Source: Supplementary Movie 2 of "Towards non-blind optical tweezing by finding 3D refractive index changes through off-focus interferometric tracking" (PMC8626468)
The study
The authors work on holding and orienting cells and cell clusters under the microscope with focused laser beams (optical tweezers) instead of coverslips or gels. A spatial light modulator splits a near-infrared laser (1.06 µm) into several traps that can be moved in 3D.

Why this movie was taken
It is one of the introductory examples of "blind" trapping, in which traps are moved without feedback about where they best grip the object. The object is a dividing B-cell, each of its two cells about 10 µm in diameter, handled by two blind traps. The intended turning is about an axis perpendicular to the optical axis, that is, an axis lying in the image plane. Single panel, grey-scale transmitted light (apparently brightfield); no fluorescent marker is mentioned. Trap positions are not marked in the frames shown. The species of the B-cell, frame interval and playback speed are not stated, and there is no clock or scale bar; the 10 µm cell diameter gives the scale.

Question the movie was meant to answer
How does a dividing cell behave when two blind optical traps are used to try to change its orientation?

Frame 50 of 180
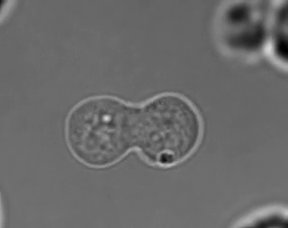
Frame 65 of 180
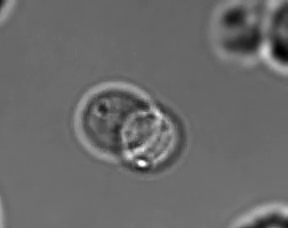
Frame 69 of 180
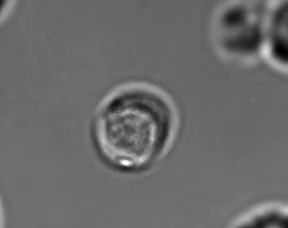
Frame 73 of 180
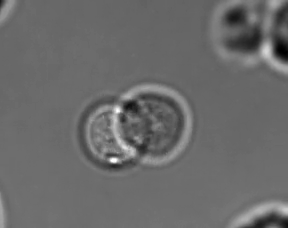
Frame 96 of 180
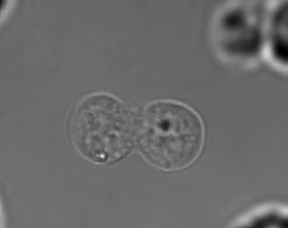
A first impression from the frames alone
Near-identical poses one cycle apart lead to different outcomes: a failed tip, then a successful one. Seen: frames 31 and 119 look alike, and so do 72 and 160, each pair 88 frames apart. Frames 41 and 128 also nearly match (sister thickly haloed, axis swung the same way). After 41 the pair falls back, is level at 47 and stays flat until at least 57. After 128 it keeps tipping (133-139), then waits upright through about 144-154. The long flat rest and short upright of one cycle become a short flat rest and long upright in the next, yet the pair ends in step. Inference: flat and upright may be two metastable orientations within a repeating trap cycle, with escape at variable times. Near frame 128 the pair also lies somewhat less than 1 µm further toward the sister's side than at 41, which could tip the balance.

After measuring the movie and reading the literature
A trapped dividing cell slips, then stands up
Two laser traps turn one dividing cell in regular half turns; at three of four flat passages the pair shifts right and falls back, and at the other one it tips through, slides about 6 µm left, stands on end and returns in step, probably because one trap lost and regained its grip.

Trap positions are not shown, so the cause cannot be tested in this movie; what follows separates the motion seen from the mechanism inferred. It concerns one dividing B-cell and four flat passages.

The first reader's observation holds. Poses 88 frames apart match closely (31/119 r=0.74, 72/160 r=0.84, 41/128 r=0.69), yet 47/135 match at 0.06. After frame 42 the pair falls back and recrosses flat only at 56; after 126 it goes straight through. The long upright rest, 144-156, occurs in one of four half turns.

The whole movie adds context. First crossings of flat come at 37, 82, 126 and 170, so the drive looks regular. The fall-back occurs in three of four passages, so the direct passage is the exception. In those three the pair shifts right by about 2, 4 and 4 µm; in the exception it slides left by about 6 µm and is carried back while upright (a second tracker). Neighbours drift slowly without stepping, so the stage did not jump.

The likeliest reading, about 60%, is slip and regrip: one trap held the pair, which stood along that beam until both traps held it again. Switching off one of two traps is known to stand a rod-shaped bacterium along the beam. Sudden rigid steps of 10-13 px between frames fit release and recapture, since trap markers in Movie 3 move smoothly.

Several results count against a tidy version. In the exceptional passage the tip comes before most of the slide, so the slide may be a consequence. At the start of the movie the pair is displaced right but still tips through, so the side does not decide the outcome. A circular orbit fits the return no better than a straight line. A change in commanded trap path remains possible, about 25%.

Random escape between two metastable orientations is weakly supported: first flat crossings are tightly timed and the long upright rest is in a displaced, moving pair. Four passages cannot give a dwell-time distribution. The offset of about 1 µm at 128 is real but its role is untested.

Movie 1 shows a side excursion in three of three cycles, consistent with periodic slip; the outcome itself cannot be tested there. The source paper says blind traps slip, mostly about clusters, and sketches it in Fig. 2c, but I found no analysis of this movie. The result is a modest example of known frustrated trapping and says nothing new about cell biology.

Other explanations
1) Two metastable orientations with random escape (first reader), about 12%. For: two unequal rests and near-identical poses. Against: first flat crossings are within 1 frame of 44-45 in 3 of 3 intervals, and the one long upright rest is displaced and moving. A mixed form (a small difference at flat decides the branch, then slip) is not excluded. 2) Different commanded trap path in passage 3 or hologram jumps, about 25%. For: no trap record; sudden rigid steps; orbit fit does not discriminate. Against: timing continues in step through passage 3; Movie 3 markers move smoothly. The movie cannot decide. 3) Stage jump, splice or dropped frames, about 3%. Against: neighbours do not step with the pair; one near-duplicate pair only (3-4). 4) The sub-micrometre shift at 128 tips the balance: by the second tracker -5 px at 128 against +2 px at 41, about 1 µm; it is present, but whether cause or early sign is untested, and n=1.

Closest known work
Nearest opened: PMC5159804: two holographic traps hold E. coli flat and switching one off stands it along the beam. Same: elongated cell, two traps, flat versus upright. Different: deliberate, bacteria, no trap cycle. PMC8626468 (source, opened): blind traps slip repetitively, without analysing Movie 2. PMC8126562 (opened): multiple-focus rotation said to suit only simple shapes; no slip cycle. Not opened, abstracts only: PMC5458125 (control of non-spherical particles is difficult), PMC7612066 (two-beam pitch rotation, spheres remain free to spin), PMC4753417 (Brownian torque blurs synchronous/asynchronous rotation, magnetic). What is left as new: the description of one dividing pair that falls back in 3 of 4 flat passages and in 1 of 4 tips through, is displaced, and re-enters in step.

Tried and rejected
Segmentations in checks merged the pair with a neighbour and were discarded; a check leaked into the neighbour's halo, so positions were remeasured by an independent tracker in a check, which confirmed the side shifts and reduced the right ones. A check failed on a software error. The Movie 1 mask of a check was wrong and redone. A splice at 14-15 and 147-150 was suspected and not supported. The orbit fit did not discriminate. 'Right shift means fall-back' was rejected as a rule because of frames 1-21.

